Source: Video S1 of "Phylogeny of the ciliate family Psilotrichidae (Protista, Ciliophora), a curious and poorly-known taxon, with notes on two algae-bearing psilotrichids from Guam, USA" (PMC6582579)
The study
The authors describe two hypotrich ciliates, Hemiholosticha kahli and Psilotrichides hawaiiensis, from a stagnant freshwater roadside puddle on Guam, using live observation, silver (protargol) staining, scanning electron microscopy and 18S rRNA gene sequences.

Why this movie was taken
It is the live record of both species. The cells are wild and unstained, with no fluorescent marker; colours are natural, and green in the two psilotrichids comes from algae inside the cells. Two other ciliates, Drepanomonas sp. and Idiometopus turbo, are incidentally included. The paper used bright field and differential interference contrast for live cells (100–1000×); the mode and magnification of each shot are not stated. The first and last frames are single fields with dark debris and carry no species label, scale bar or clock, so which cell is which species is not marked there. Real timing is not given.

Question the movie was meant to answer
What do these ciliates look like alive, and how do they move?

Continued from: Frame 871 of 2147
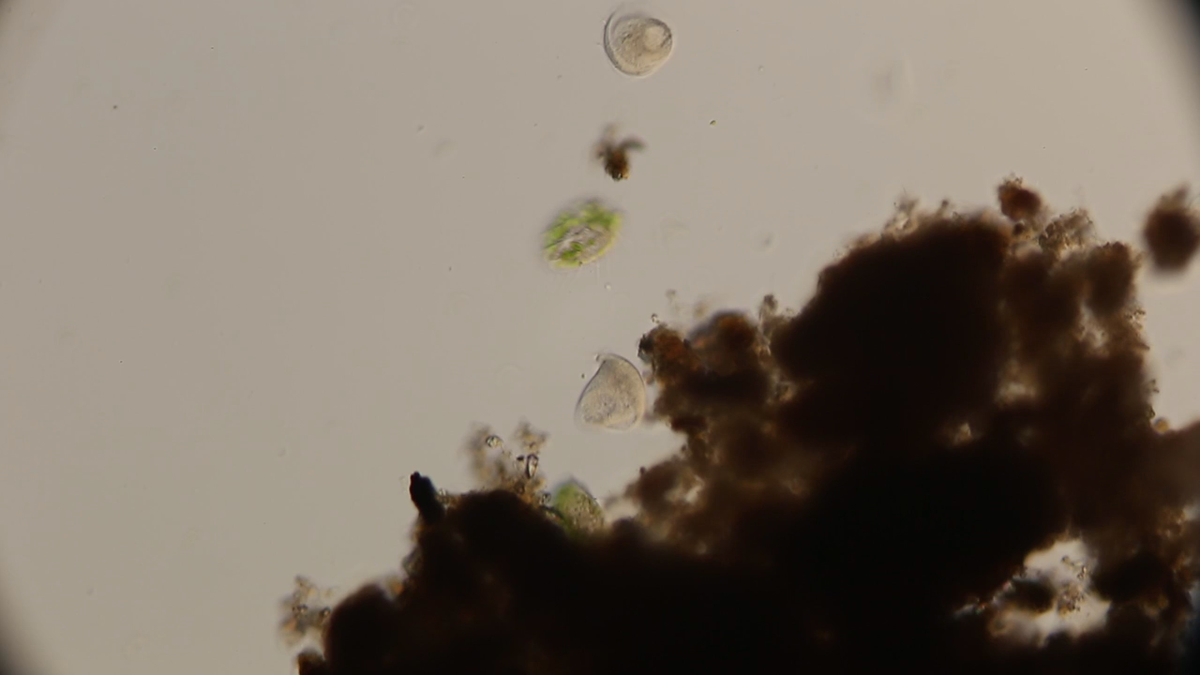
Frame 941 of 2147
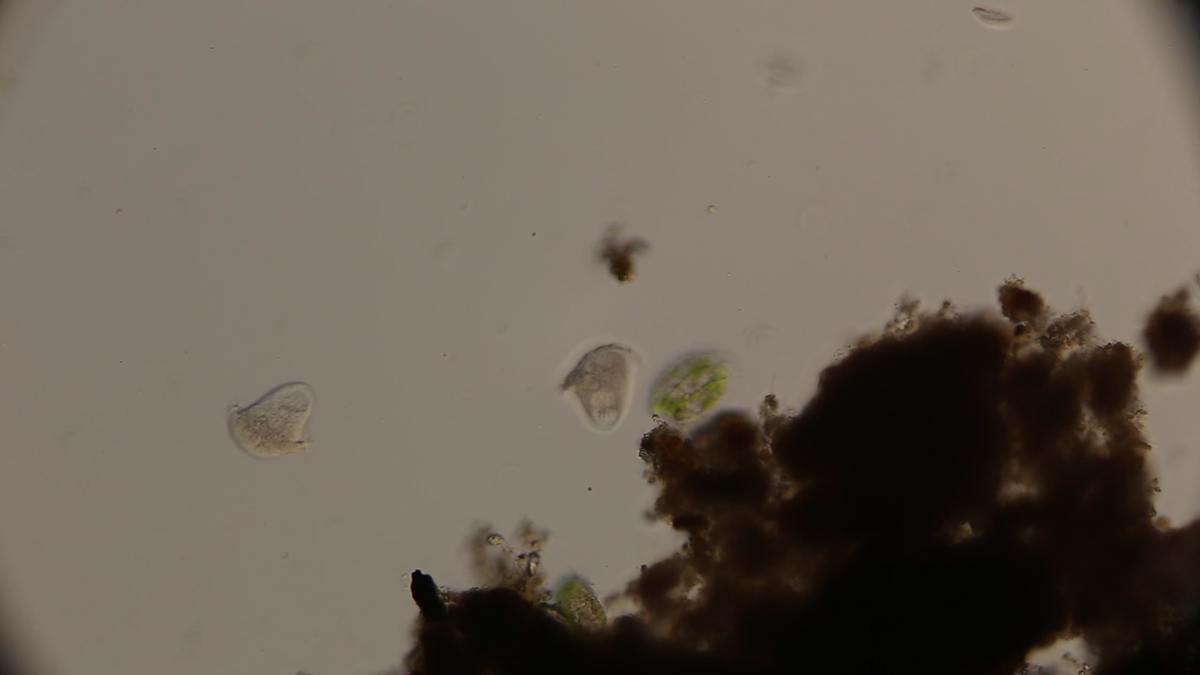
The ciliates are turning back toward the debris. Measured against the small clump beside it, the alga-bearing swimmer slips between the clump and the debris, then swings through an arc about a body length across and returns to the edge. It covers about a body length per 12 frames at first, then about half that. Asymmetric ciliary thrust would produce such an arc, so the "nearly straight" course I described was only one leg of it. A food or contact cue is possible, but no feeding is visible.

The outer colourless ciliate also reverses, passes the clump on its open-water side and swims away alongside the debris at roughly one body length per 12 frames. It leaves view briefly, so I infer its identity from its course. Its clear vesicle tends to trail, fitting the terminal contractile vacuole described in metopids such as *Metopus* and *Brachonella* (PMC11857559), the wider group of *Idiometopus*. Its partner moves out only about one body length.

Farther out, smaller colourless cells glide slowly; one comes into focus with sharp lengthwise ridges, which strengthens the *Drepanomonas* guess. The lodged green cell has not moved.

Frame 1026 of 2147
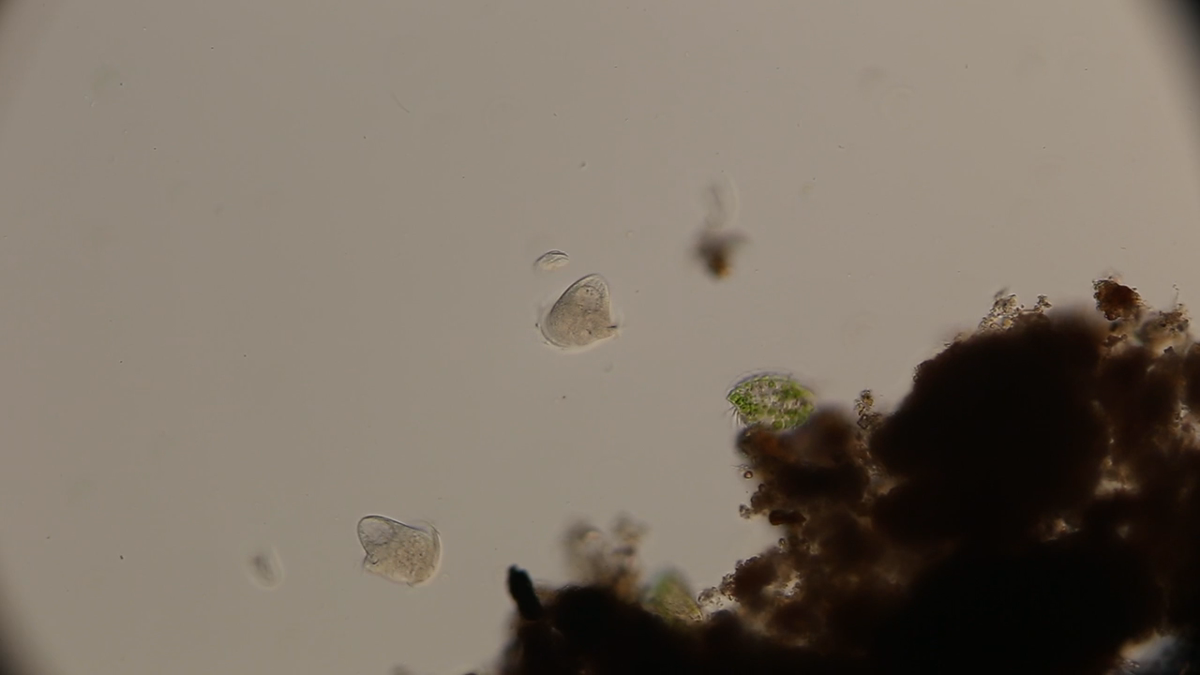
The alga-bearing swimmer has stopped cruising and now stays at the debris edge. It shifts less than a quarter of a body length against the detritus, yet swings its long axis and rolls from its broad face to a domed profile, flatter side toward the debris. Bristles, probably cirri or membranelles, project from one end. Hypotrichs elsewhere walk on ventral cirri, so it may be gripping or browsing, although neither foothold nor feeding is visible. This stop revives a possible attraction to detritus.

The outer colourless ciliate swims on at about a body length per 14 frames, then reverses and returns slightly faster. Its clear vesicle trails both ways, so it turned around rather than backed up, supporting a posterior contractile vacuole; no emptying is seen. Its partner curves outward at under half that pace, slowing.

A small, ridged, *Drepanomonas*-like cell glides up beside that partner, at two to four of its own lengths per stretch, without evident response from either. The lodged green cell stays put.

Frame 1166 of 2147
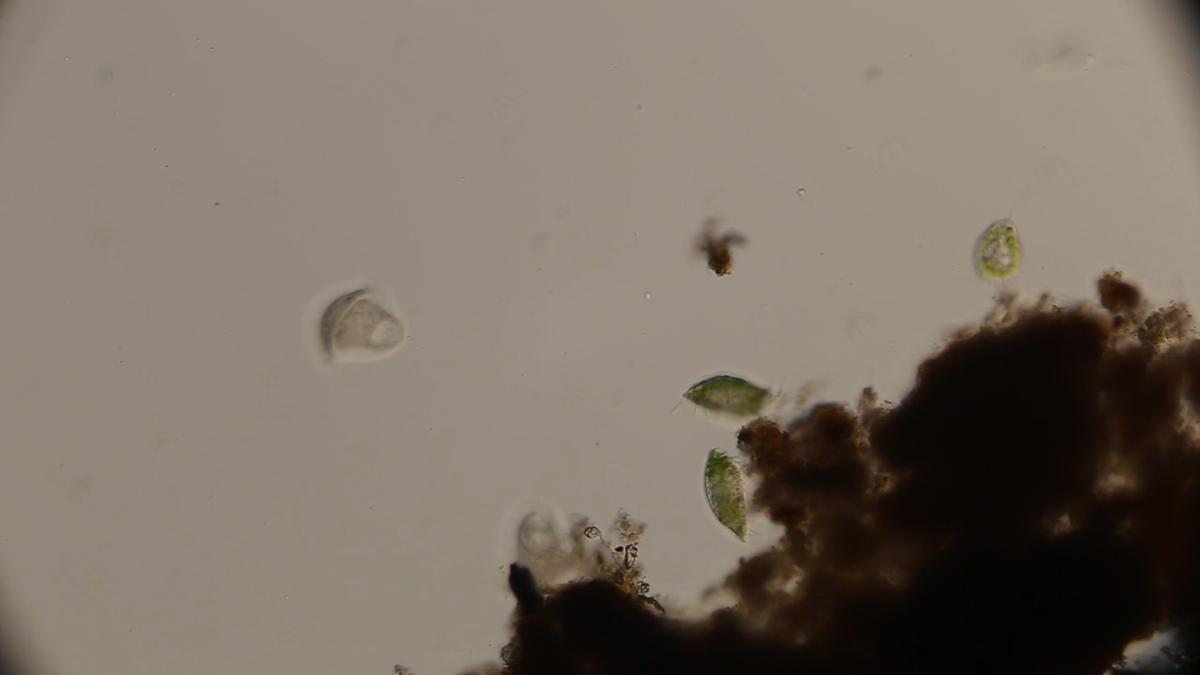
The lodged green body has left its notch, which settles it as a living, motile ciliate rather than free algae. The notch is empty after the cell emerges by about a body length, and it then slows beside the debris edge. Both it and the lingering swimmer show lens-like side profiles fringed with bristles. The lingering cell still shifts less than half a body length while rolling, so its cirri or membranelles are probably working without net travel, perhaps for browsing.

A smaller alga-bearing cell arrives toward the debris at nearly five body lengths per 23 frames, pointed end trailing, matching the fast swimmer's pace and posture; identity remains a guess.

The colourless pair pass in opposite directions. Judging by continuous courses, the slower one stalls beside the detritus, while the other loops back into open water at one to two body lengths per stretch. Its vesicle again trails, with no emptying seen. The *Drepanomonas*-like cell simply glides away.

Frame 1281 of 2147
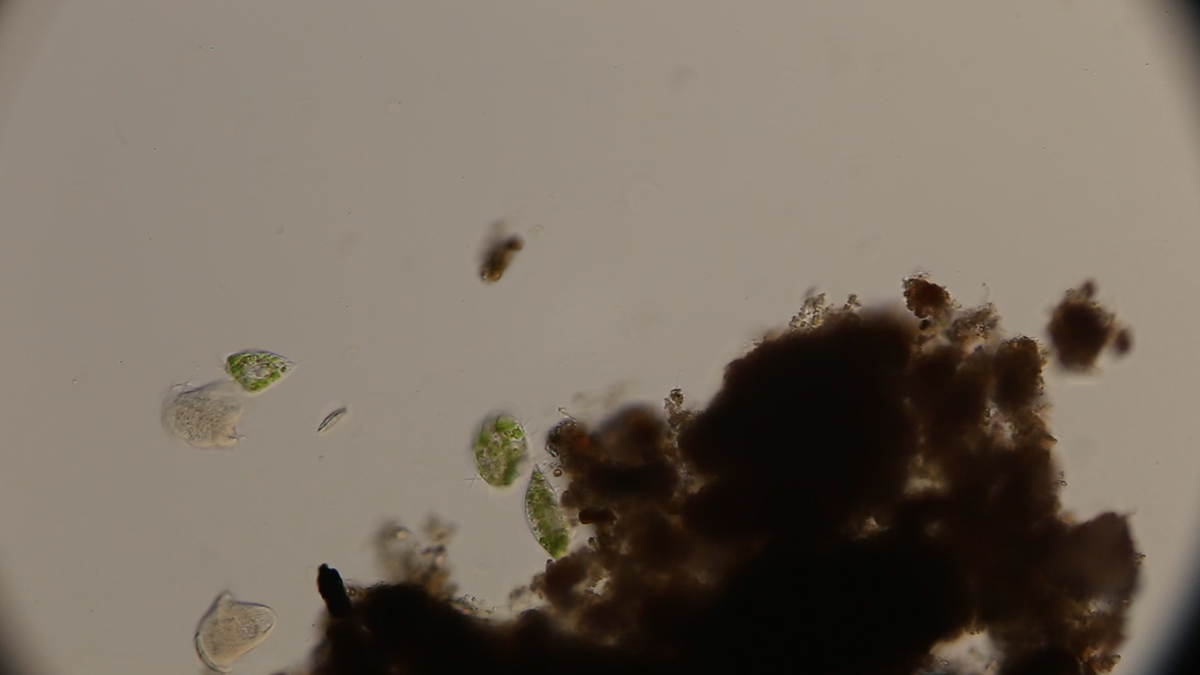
The small alga-bearing ciliate shows that one cell can change gait. Beside the debris it advances only one to two body lengths per 19 frames, nearly halts in a rounded, probably end-on view, then accelerates to about four, pointed end trailing, past the lingering cells and on toward a colourless ciliate. By the end its bristled front lies against that cell's margin. Pace alone therefore cannot separate the two green species, as I had suggested. A change in ciliary beat or less turning in place could explain the gait change; beats are not resolved.

The two lingering green cells each shift less than a body length. One rolls from side profile to broad face and briefly defocuses, so a continuous ventral grip on the detritus is unlikely for it; feeding remains unseen.

The faster colourless ciliate turns back from open water, comes dome-first alongside that lingering green cell, then turns and retreats before the small cell reaches it. This could be an avoiding reaction, but its earlier turn happened without a neighbour. Fine hairs at a trailing corner may be caudal cilia, known in metopids (PMC11857559). A slender, *Drepanomonas*-like cell glides between the two. The other colourless ciliate emerges from the detritus, moving slowly outward.

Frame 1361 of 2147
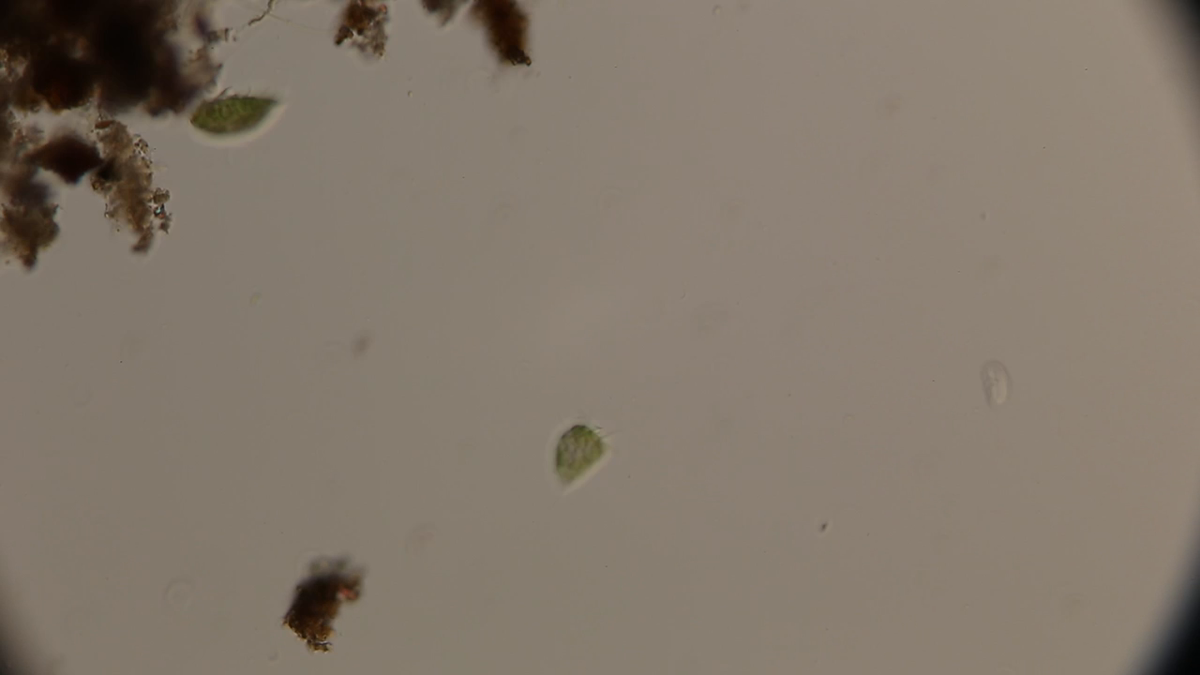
The small alga-bearing ciliate draws back from its colourless neighbour, then turns and cruises through open water. With its bristled front against the other cell, it backs off by nearly half a body length, pivots by roughly a right angle and leaves on the new heading. This is the pattern of a contact-triggered avoiding reaction, which in *Paramecium* depends on calcium entry and ciliary reversal (PMC10206458); here the trigger is inferred from the contact, and beats are not resolved.

Relative to a stationary clump it gains about one and a half body lengths, then three to four in the next similar stretch. It leaves view briefly; a cell that is probably the same one then travels about two and a half body lengths per 13 frames. It shows a broad face, then a crescent, then the face again, bristled blunt end leading and point trailing, which again fits a rigid, rolling body driven mainly by anterior cilia.

The two lingering green cells stay at the debris, one rolling into a lens-like profile. The faster colourless ciliate keeps moving outward at about a body length per stretch, while its partner creeps.

Another lens-shaped, alga-bearing cell lies against the debris reached at the end, flatter side toward it. Detritus may therefore be a recurring stopping place, though one view cannot show whether this cell is settled or passing.

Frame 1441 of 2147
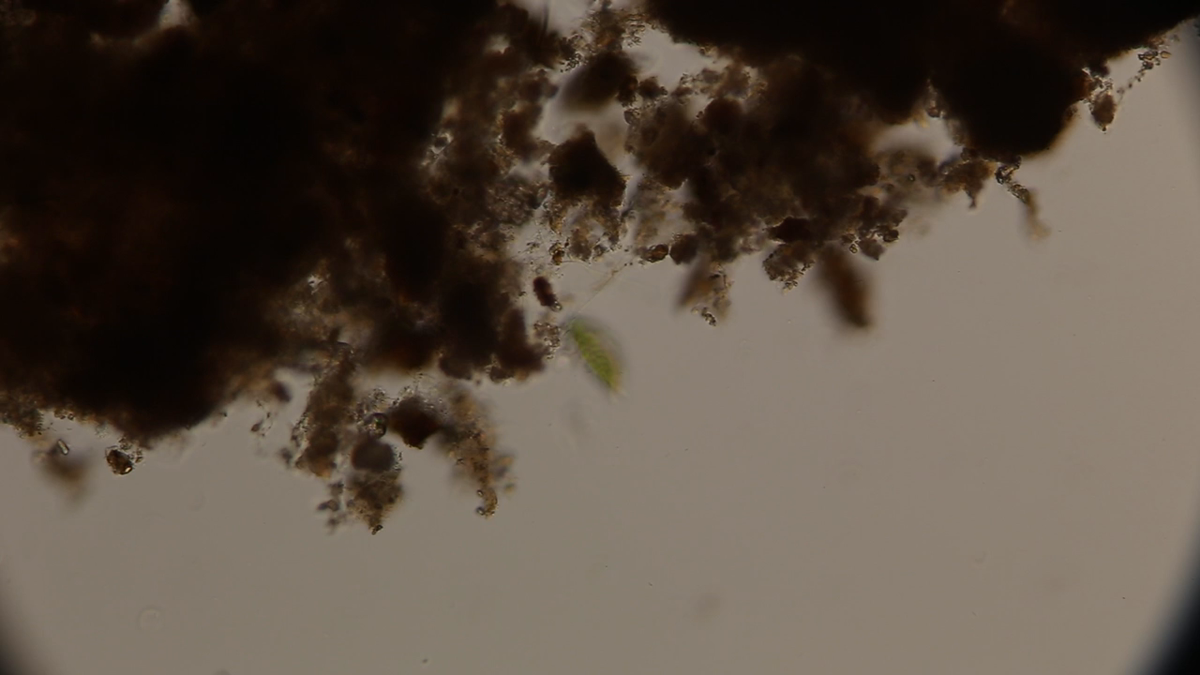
The alga-bearing ciliate by the debris is lingering rather than passing, which settles the question left open in my last note. Measured against the detritus it shifts less than half a body length, yet it turns from a lens-like profile to its broad face and back to a profile, swinging its long axis by roughly a right angle. Long bristles, probably cirri or membranelles, fan out from the margin and end nearest the detritus. Their activity probably turns the cell without net travel, as in browsing or brief cirral contact, but neither beats nor food uptake are resolved.

The smaller swimmer meanwhile keeps cruising at about two to three body lengths per 13 frames. It first heads toward the debris, then bends through a wide curve and passes a hanging strand at about one and a half body lengths without stopping. It is still swimming outward, blunt end first, when the field shifts back to the lingering cell. Debris proximity alone therefore does not trigger a halt. Its broad face gives way to a thin crescent and returns, so rolling continues through the turn.

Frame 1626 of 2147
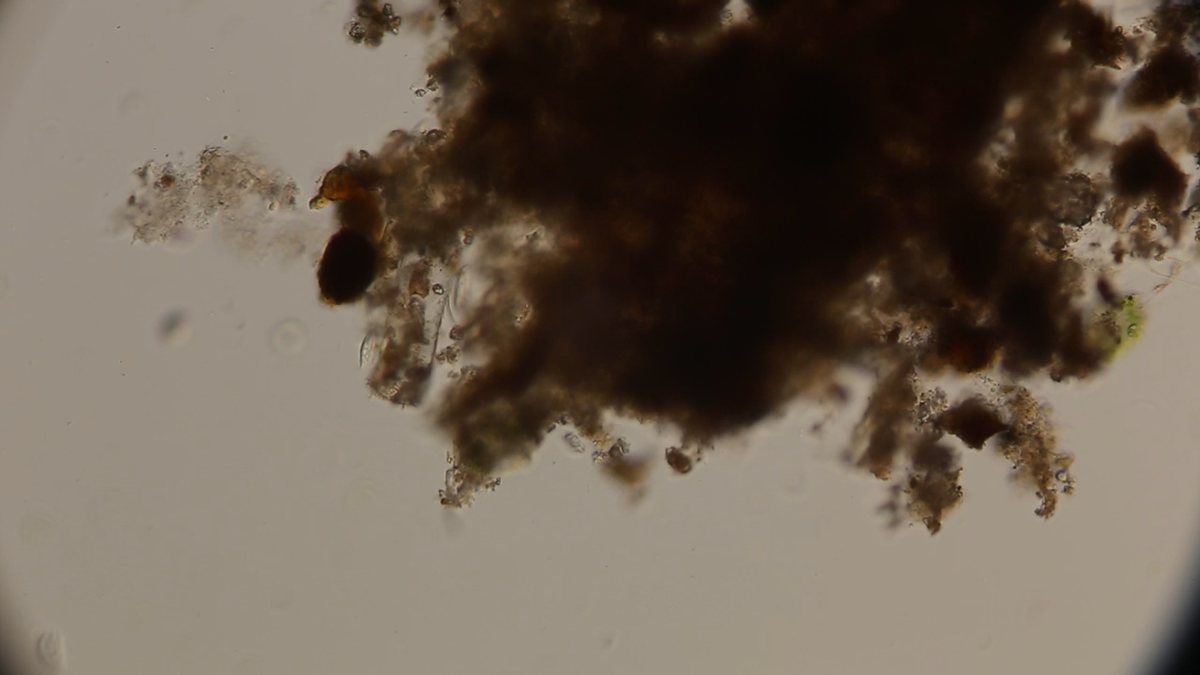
The alga-bearing ciliate keeps lingering at the debris edge, shifting less than half a body length against the detritus while repeatedly reorienting. Its pointed profile first faces obliquely outward, then swings until it tilts the other way. The cell then rolls to its rounded face, where algae surround a paler interior, and ends as a narrow profile close against the debris. Such a long stay with constant turning looks more like active browsing or intermittent cirral contact than rest, but neither beats nor feeding can be seen.

A second alga-bearing cell holds its place elsewhere along the edge and also changes from a slim profile to a broader, paler face. When that stretch comes fully into view the cell is blurred against the detritus, but a fringe of long bristles still projects from the same place, so it has probably stayed. Two such cells strengthen the view of detritus as a stopping place.

Small, slender colourless cells come and go in open water, probably *Drepanomonas*-like gliders; none visibly joins the lingering cell. The fast swimmer does not reappear.

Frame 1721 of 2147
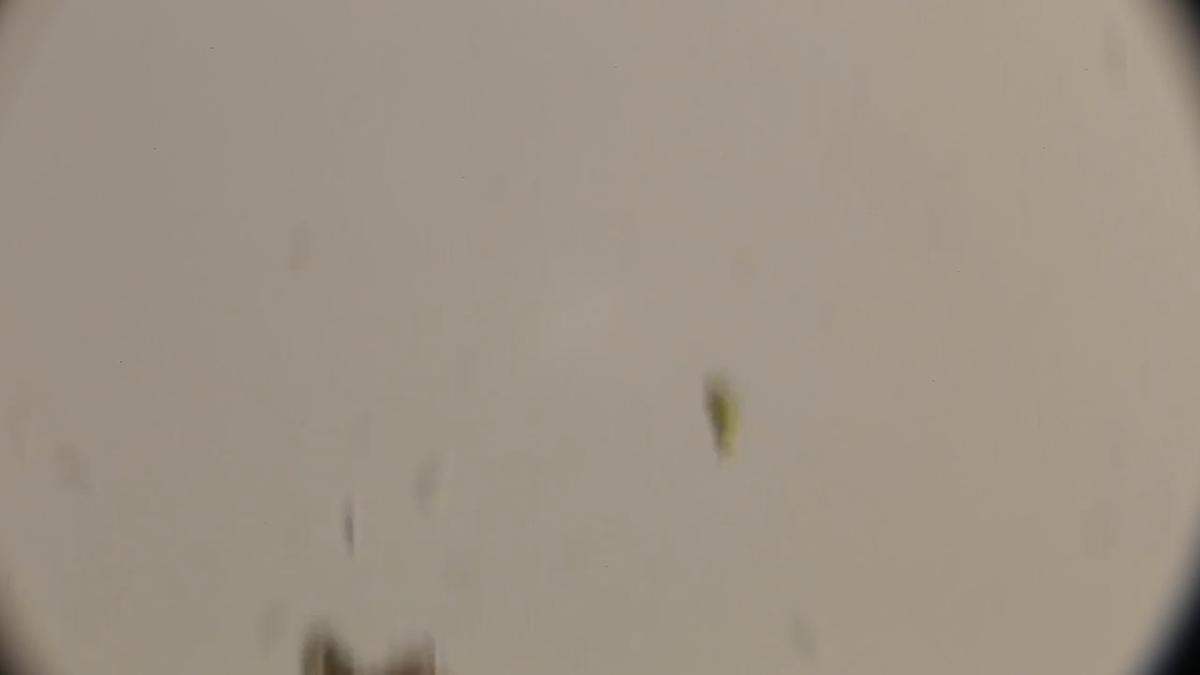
Another alga-bearing ciliate is cruising away from the detritus, so stopping there remains only one of several behaviours. Measured against the debris, it covers about two and a half body lengths in each of two 16-frame stretches, bending slightly until it heads almost straight outward. It shows its broad face, with algae crowded toward one side, then narrows to a crescent about half as wide, again fitting a rolling, curved-plate body under steady ciliary thrust; its final slim wedge is partly smear from the moving field. It resembles the fast swimmer, but that identity is a guess.

This part of the debris edge is rich in small, alga-free ciliates, which change places against stationary detritus. Sharp views show lens-shaped or crescent bodies with lengthwise lines, strengthening the *Drepanomonas* guess. They may gather to graze bacteria, though no feeding is visible.

A round green body embedded in a granular clump stays put and shows no bristles; it may be a free alga or a cyst. The two lingering green cells are out of view.

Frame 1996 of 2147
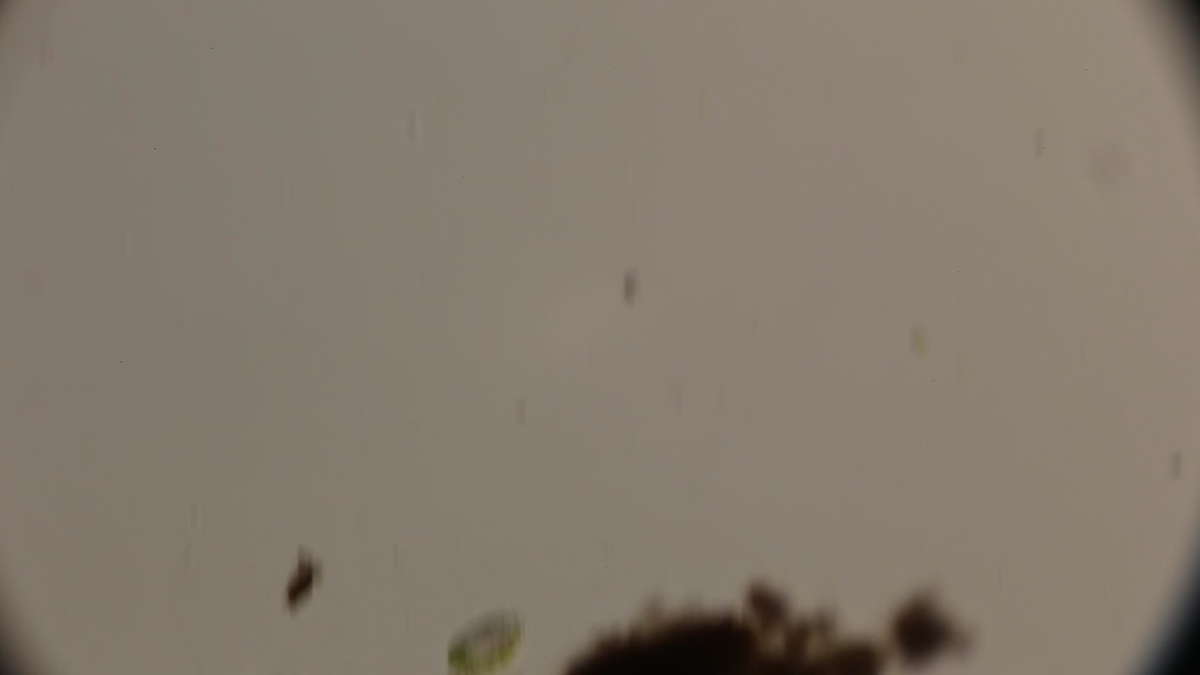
The small alga-bearing ciliate turns round in open water and comes back to the detritus, so its outward run was not a departure. It leaves view briefly, but matching size and course make it probably the same cell. It swims outward nearly three body lengths in 24 frames, bristled blunt end leading, then halts, backs by about half a length, pivots and heads for the debris, covering about four lengths in 40 frames, roughly half its fast cruising pace. Near the debris it backs and pivots again, runs about six lengths in 44 frames across the tip of the mass, then stalls and turns inward once more.

Runs separated by back-up-and-turn events are normal in freely swimming *Paramecium* (PMC10206458). Here they keep the cell within several body lengths of one detritus mass without settling, which could hold a grazer near food, although no feeding is visible. Many small, *Drepanomonas*-like gliders share this water, and one passes close by; contact is not resolved, so the turns may be spontaneous. Broad face, crescent and pointed side view keep alternating, with the point usually trailing, as expected of a rigid, curved plate.

The field then leaves this swimmer. At the end a different alga-bearing cell, over one and a half times as long, lies beside another debris mass; one smeared view cannot show whether it is lingering or passing.

